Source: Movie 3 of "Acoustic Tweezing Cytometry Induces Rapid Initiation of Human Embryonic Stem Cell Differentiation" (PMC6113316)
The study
The authors attach lipid microbubbles, coated with RGD peptide, to integrins on cultured hESCs. Pulses of 1 MHz ultrasound (one per second, usually for 30 min) push on the bubbles and so pull cyclically on the cells carrying them. They test how single cells and whole colonies respond.

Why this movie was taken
It is the calcium recording of an hESC colony given this treatment. Cells are loaded with the calcium dye Fura-2 AM, excited alternately at 340 and 380 nm, with emission collected at 520 nm. Colours are a pseudocolour map of the 340/380 ratio, which reports intracellular calcium; no colour bar is given, but warmer colours probably mean higher ratio. Single panel. The printed clock runs from 0 to 3897.04 s, about 11 s per frame. No scale bar. Not stated: when ultrasound starts and stops in the movie, which cells carry bubbles, and whether the line is H9 or H1.

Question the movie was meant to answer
Does intracellular calcium in the colony's cells change over the recording, and if so when, where and in which cells?

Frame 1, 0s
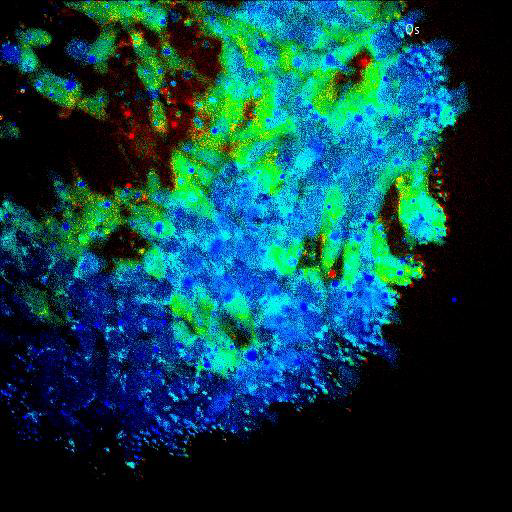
This is a colony of human embryonic stem cells, an epithelium-like sheet held together by E-cadherin junctions and anchored to its matrix by integrins, with actomyosin linking the two. Such cells normally keep cytosolic calcium near 100 nM by pumping it out across the membrane and into the endoplasmic reticulum. Pulling on integrins through RGD-bound microbubbles could raise it, by opening stretch-sensitive channels or by releasing stores through IP3 receptors. Gap junctions or released ATP could then carry the signal to cells without bubbles; in other hESC colonies, after one cell was porated by a bubble, calcium rose only in cells joined to it by contact [PMC7589565]. Fura-2 reports this because calcium binding raises its 340/380 ratio.

At the start the colony looks mostly at rest, but not uniformly. The packed interior and much of the outer margin hold a low ratio, while cells bordering gaps in the sheet, and the elongated, loosely attached cells beside the largest gap, sit at a moderately higher one. Those cells may have higher resting calcium because they have fewer neighbours and more free edge, though uneven dye loading or cell thickness could contribute. The extreme ratios inside the gaps are probably noise where there is little dye. Clusters of bead-like granules overlie the cells along the outer margin. They are probably attached microbubbles, because in a brightfield movie of this study bubbles gather along the colony's edge in the same way, but nothing here labels them. One frame cannot show whether any cell is already signalling.

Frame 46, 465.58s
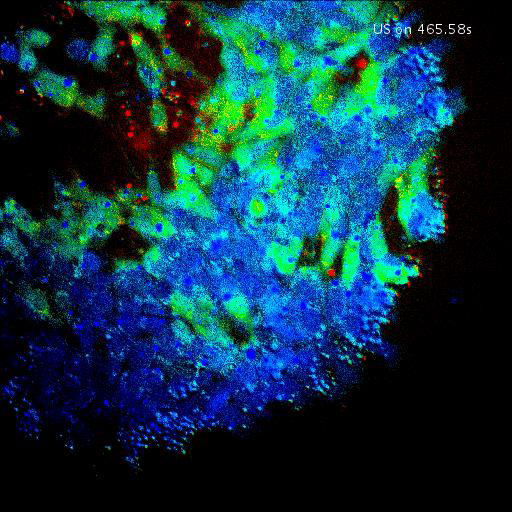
The colony has not answered the first minutes of ultrasound with a general calcium rise, but two separate cells have. The pulses started at about 300 s on the printed label, yet by 465 s most cells hold the same or a slightly lower ratio. The decline is gradual and was steepest before ultrasound: the cell cluster below the small lower gap loses its raised ratio step by step from the start, and the lobe at the outer margin falls more slowly. Those cells are probably pumping calcium back down after handling and loading, although dye bleaching or leakage could also lower the ratio.

Against this drift, one small, rounded cell in the packed interior starts to rise at about 350 s and stands out clearly by 465 s. An elongated cell on the edge of the largest gap brightens from about 340 s and is already easing at 465 s. Both rises begin within about a minute of the first pulses, as a response of bubble-bearing cells would, but two cells are too few to exclude spontaneous activity. Their neighbours stay low, so no spread through gap junctions or ATP is visible yet. Spikes shorter than the 10 s sampling could be missed.

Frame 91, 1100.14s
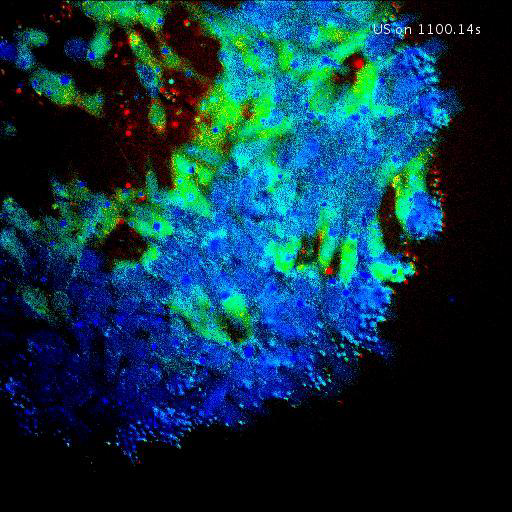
After more than thirteen minutes of ultrasound, the colony still shows no shared calcium rise, and the cells that stood out early have gone quiet. The rounded interior cell holds its high ratio until at least 610 s, is only about a third of the way above its old level at 790 s, and eases back to it by about 1000 s. It was therefore strongly raised for more than 200 s, far longer than a single calcium spike. The smooth tail suggests that PMCA and SERCA pumps gradually outpaced entry or release, and argues against the cell simply detaching. The clock skips nearly three minutes between 610 and 790 s, so the start of its fall, and any brief event then, went unrecorded. The elongated cell beside the largest gap recovers sooner, by about 600 s.

No neighbour follows either cell, arguing against a lasting or slow signal spreading from them. Many cells bordering the gaps keep their raised ratio, but some sink steadily, including one at the edge of the largest gap and one beside the small lower gap. That loss runs straight on from before ultrasound, so it looks like slow recovery of calcium or loss of dye rather than a response to the pulses.

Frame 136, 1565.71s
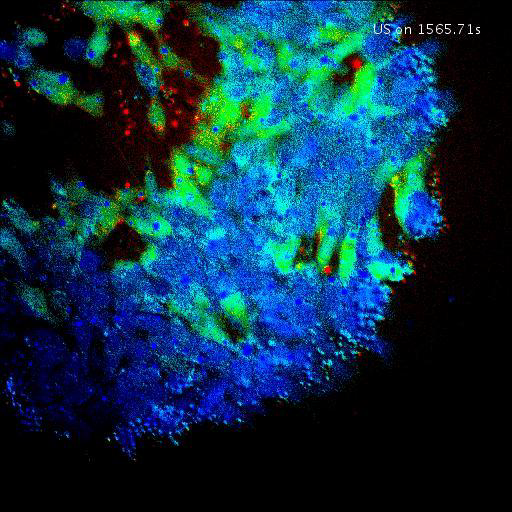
After roughly 21 minutes of ultrasound, the colony is still holding its calcium steady. From 1100 to 1566 s the packed interior stays at a low ratio, most cells bordering the gaps keep their moderately higher one, and no cell rises and stays high. Neither of the two cells that rose early shows a second rise. The slow decline of the first minutes has nearly levelled off across the sheet, as expected if entry and leak are now balanced by the PMCA and SERCA pumps, though a few cells beside the gaps are still sinking. Spikes of a few seconds could still escape detection.

The sheet itself barely changes: its gaps and outer margin keep their outlines, and the bead-like clusters, probably bubbles, still sit along the margin. So no large contraction or retraction accompanies the pulses. This does not show that the cells ignore the force. In other cells, integrin pulling can raise actomyosin tension through RhoA and ROCK without a sustained calcium rise, but Fura-2 would not report that. Too few bubbles bound to the interior cells could equally explain their quiet.

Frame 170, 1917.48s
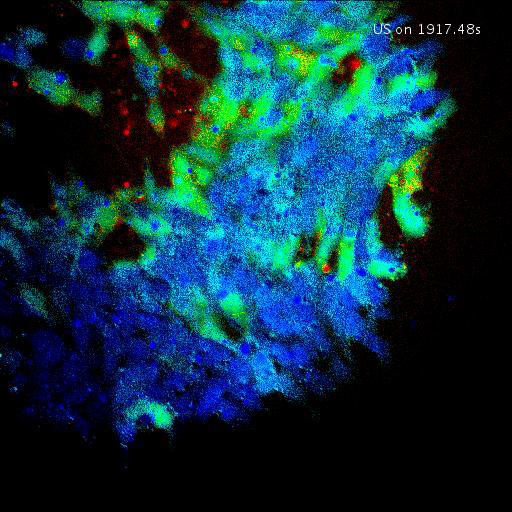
After about 22 to 27 minutes of ultrasound, the colony leaves its quiet state: its bead-covered margin is stripped and cells there and in the upper sheet raise their calcium. The beads, probably clustered microbubbles, shift outward and mostly leave between about 1690 and 1790 s. The pointed cell ends and thin lamellae that appear were partly visible beyond the beads before, so the cells are mainly uncovered rather than retracted. Why the beads leave is not shown.

Cells beside the upper gap rise first, from about 1600 s, peak near 1750 s and partly recover. At the left edge a faint rounded cell flares at 1607 s and fades over minutes. A crescent at the lower margin brightens faintly from about 1640 s, while beads still cover part of it, then strongly, its far end first; uncovering alone therefore cannot explain it. An upper marginal cell follows at about 1720 s, as its beads go.

Beyond the outer gap, most of the outer part of a low-ratio lobe vanishes within one or two frames at 1793 s. The cell beside it, never hidden, rises within about 20 s, probably through torn contacts, stretch or ATP from the lost cell. One interior cell climbs from about 1760 s and is still high at 1917 s. No wave crosses the sheet.

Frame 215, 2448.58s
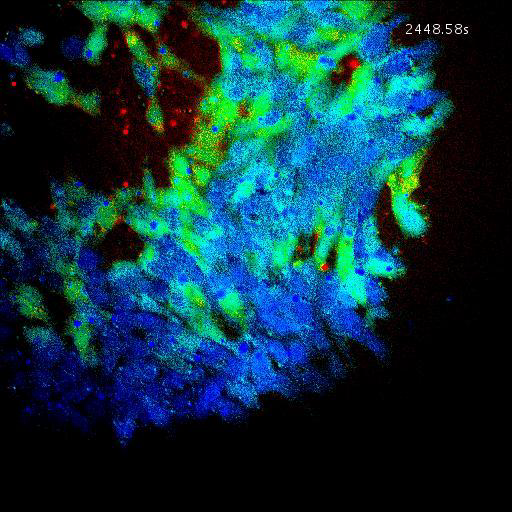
Calcium rises in the colony stay local, but around one gap several cells fire together, and the elevations outlast the ultrasound, whose label disappears at about 2100 s. In the lower sheet a faint, low-ratio rounded cell vanishes between 1969 and 1990 s, leaving an open gap. In the same 30 s at least four cells around it rise steeply, peak between about 2040 and 2120 s, then ease slowly and stay raised at 2448 s. They were visible at a low ratio just before, so uncovering is unlikely. The lost cell probably triggered them by spilling ATP, tearing junctions or releasing tension; whether it burst or detached is not shown.

Other rises are separate and mostly reverse. A cell near the outer margin climbs from about 1940 s and peaks near 2060 s, its flank follows more weakly about 100 s later, and both recover by about 2450 s. The crescent's elevation moves from one end to the other and fades after 2155 s. A lower marginal cell peaks near 2165 s. The cells beside the upper gap rise a second time, to about 2365 s, as if oscillating, while scattered interior cells brighten from about 2180 s and the interior cell raised earlier recovers. The clock skips from 2176 to 2252 s. Without an untreated colony, spontaneous activity remains possible.

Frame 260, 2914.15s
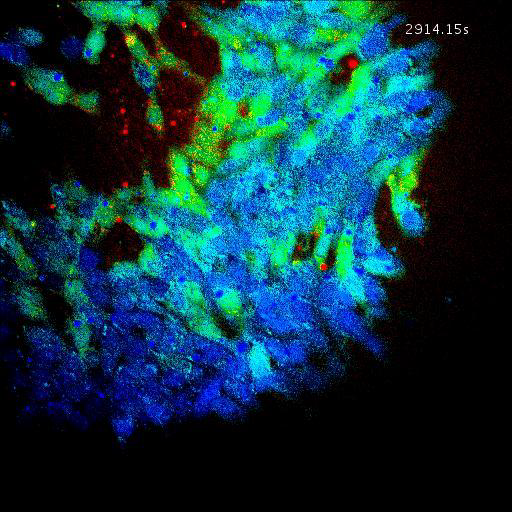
Well after ultrasound stopped, the colony is still reshuffling its calcium cell by cell, with some cells recovering while others begin to rise. The cells around the gap that opened in the lower sheet slowly lose ratio but stay above their neighbours, and the gap keeps its shape. Cells at the outer margin, the cells beside the upper gap and two of the interior areas raised at 2448 s also fall. Their pumps are probably outpacing entry or release, although dye loss could add to slow declines.

Dye loss does not explain the opposite changes. One cell at the lower margin starts rising at about 2610 s and stays high through 2914 s, while its neighbours remain low. An elongated cell in the sheet below the largest gap climbs from about 2750 s and peaks near 2860 s. An elongated cell in the upper interior starts at about 2810 s and is still climbing steeply, and a cell at the edge of the largest gap regains part of its early ratio. These separate onsets suggest store release or channel opening within individual cells, perhaps spontaneous, rather than a spreading wave; none needs ongoing pulses.

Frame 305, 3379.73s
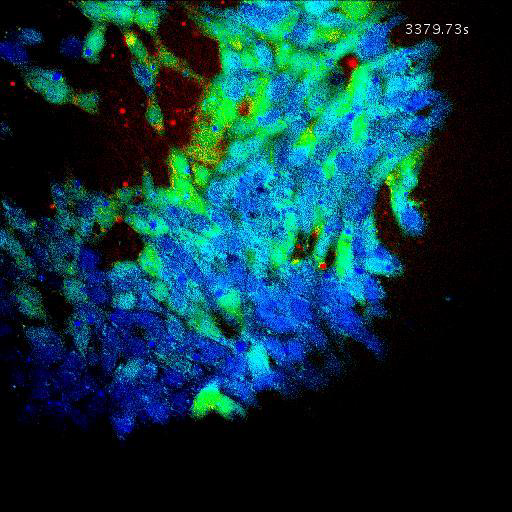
More than 20 minutes after ultrasound stopped, the colony's cells are still raising calcium one by one, in the lower sheet and the upper interior. The strongest responder in the lower sheet is a bent cell at the lower margin: it begins to rise at about 3130 s, climbs over the next four to five minutes and is still high at 3380 s. An adjoining lobe follows slightly later, so calcium may be spreading within one bent cell or into a coupled neighbour, but cells around them stay low. So slow a climb probably means calcium entry outpacing the pumps, perhaps through store-operated channels; membrane damage could look similar.

A cell beside the lower gap lifts slowly, and a small cell just beyond it rises sharply from about 3010 s, peaks near 3180 s and then partly recovers, which hints at local coupling without proving it. A separate rounded cell joins from about 3200 s. In the upper interior the ratio lifts across many cells, while single cells stand out: one passes through a rise that peaks near 3360 s, and the elongated cell that began at about 2810 s stays high. The elongated cell below the largest gap has fallen back about halfway. With gaps and margins nearly unchanged, no new large retraction explains these onsets.

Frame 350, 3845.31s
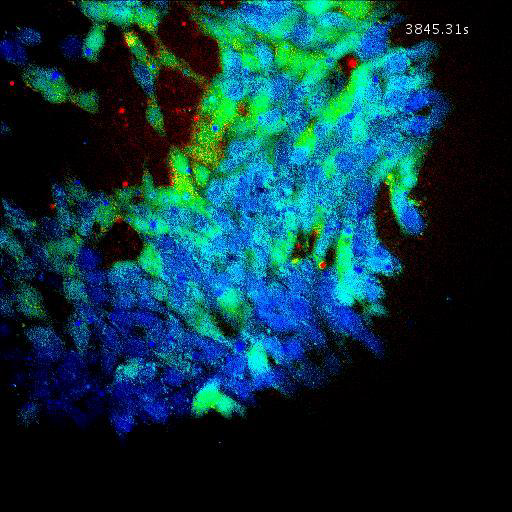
More than 20 minutes after ultrasound stopped, one cell of the colony goes through the recording's strongest calcium elevation and then clears it. It is the cell near the outer margin that had already risen and recovered around 2060 s, so this is a second, larger event. Its ratio climbs steeply within about 20 s at 3420 s, stays extreme to about 3650 s along with a thin tail toward the margin, and is only modestly raised by 3780 s. Store release followed by store-operated entry could sustain this before the pumps win. Recovery argues against lasting rupture, though a small, resealed membrane wound remains possible.

The flank beside it follows from about 3480 s and partly recovers, as it did after the first event, and two small marginal cells on the other side rise to a peak near 3660 s. The repeated order suggests local coupling or ATP. A lag of a minute or more is far slower than the 2 to 4 µm/s calcium waves of other hESC colonies [PMC7589565]. Cells farther away do not follow.

Elsewhere, a cell beside the small lower gap rises at about 3390 s, the cells near the upper gap rise a third time and partly recover, and the small cell beyond the lower gap fades. The lower-margin cell stays high. The colony's elevations remain local and asynchronous; spontaneous activity is still not excluded.

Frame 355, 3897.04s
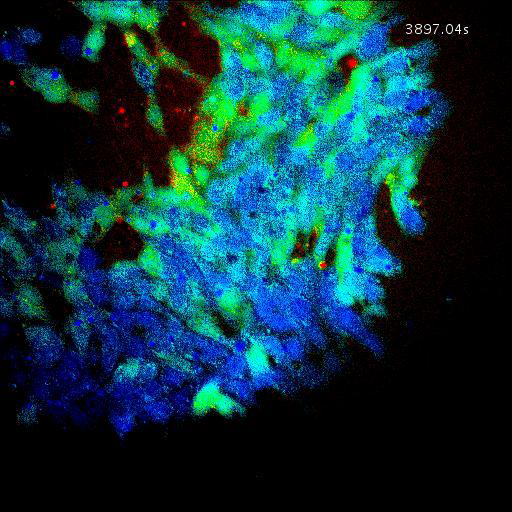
In the last 52 s nearly all of the colony's cells hold the calcium levels they had already reached. One exception is the cell beside the small lower gap that rose at about 3390 s: its ratio falls by about a third, so its pumps are now clearing calcium after some eight minutes. The lower-margin cell is still high, more than twelve minutes after it began to rise, though below its peak. The flank beside the cell that had the strongest elevation also stays raised, and so do the cells near the upper gap. Plateaus this long probably mean that calcium entry, perhaps store-operated, balances PMCA and SERCA pumping. A slow leak through a damaged membrane remains possible for the lower-margin cell.

Over the whole recording, calcium does change, mostly cell by cell. Two cells rise about a minute after ultrasound starts; most rises begin late in the ultrasound, as the beaded margin is stripped and two neighbouring bodies are lost, or after it. Some cells repeat, and one group fires together around a new gap. No wave crosses the sheet. The timing would fit a delayed response to integrin pulling, or to cell loss and damage, but without an untreated colony or a bubble map this movie cannot separate these from spontaneous activity.

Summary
Human embryonic stem cells form a sheet coupled by E-cadherin junctions and anchored by integrins. Pulling on bubble-bound integrins could admit calcium through stretch-activated channels or release it from stores, while PMCA and SERCA pumps restore rest. Fura-2 reports the balance.

At 0 s most of the colony's cells hold a low ratio, and cells bordering gaps sit higher. Ultrasound, labelled on from about 300 to 2100 s, brings no early general rise. Calcium drifts down, and only two cells rise early, both within about a minute of the first pulses: a rounded interior cell, high until at least 610 s, and an elongated cell beside the largest gap. From about 1600 s rises become frequent. The bead-like margin, probably clustered microbubbles, is stripped between about 1690 and 1790 s; part of a lobe is lost at 1793 s and a rounded cell in the lower sheet by 1990 s, and the cells beside each loss rise within about 30 s. After ultrasound, onsets continue cell by cell: a lower-margin cell from about 3130 s, which stays high to the end, and a cell near the outer margin that rises near 2060 s and again, far more strongly, from 3420 to 3650 s. No wave crosses the sheet.

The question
The movie answers this partly. Calcium does change, mostly late in ultrasound or after it, and mostly in individual cells or small groups. The 0 and 1100 s frames show a largely quiet colony. The 2448 s frame shows the cells still raised around the new gap in the lower sheet, and 3380 and 3897 s show the sustained lower-margin cell and scattered interior cells. Rises gather at margins, around gaps and in parts of the interior; some reverse, some repeat and others persist. By the end about a fifth of the sheet's area reads clearly above its level before 1600 s. The cause remains open: there is no untreated colony or bubble map, dye and focus effects could shift some ratios, and 10 s sampling with two clock gaps (610 to 790 s, 2176 to 2252 s) could miss brief spikes. In another study of hESC colonies, with single stronger pulses and short recordings, neither ultrasound nor bubbles alone started calcium waves [PMC7589565], which makes a bubble effect plausible but does not replace the missing control.

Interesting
First, neighbours rise as a cell is lost. Twice, at about 1793 and 1990 s, a low-ratio body disappears within one or two frames and the cells beside it rise together. I am confident of the timing, not the cause: spilled ATP, torn junctions and released tension all fit. Apyrase or a P2 receptor blocker, a gap junction blocker, and propidium iodide to mark lysed cells would separate them.

Second, the beaded fringe leaves late in the ultrasound, and cells beneath or beside it rise from slightly before that time to minutes afterwards. The beads are probably microbubbles, and the cell outlines they reveal were already there, so contraction need not be involved. Labelled bubbles, followed in brightfield together with calcium, would show whether the cells that lose bubbles are the ones that respond.

Third, some cells repeat. The cells beside the upper gap rise three times, and the cell near the outer margin twice, each time followed after a minute or more by its flank. This suggests slow oscillation with weak local coupling; confidence is moderate. The lower-margin cell instead stays high for more than twelve minutes. An Orai blocker and calcium-free medium would test store-operated entry, and an untreated colony would measure spontaneous rises.

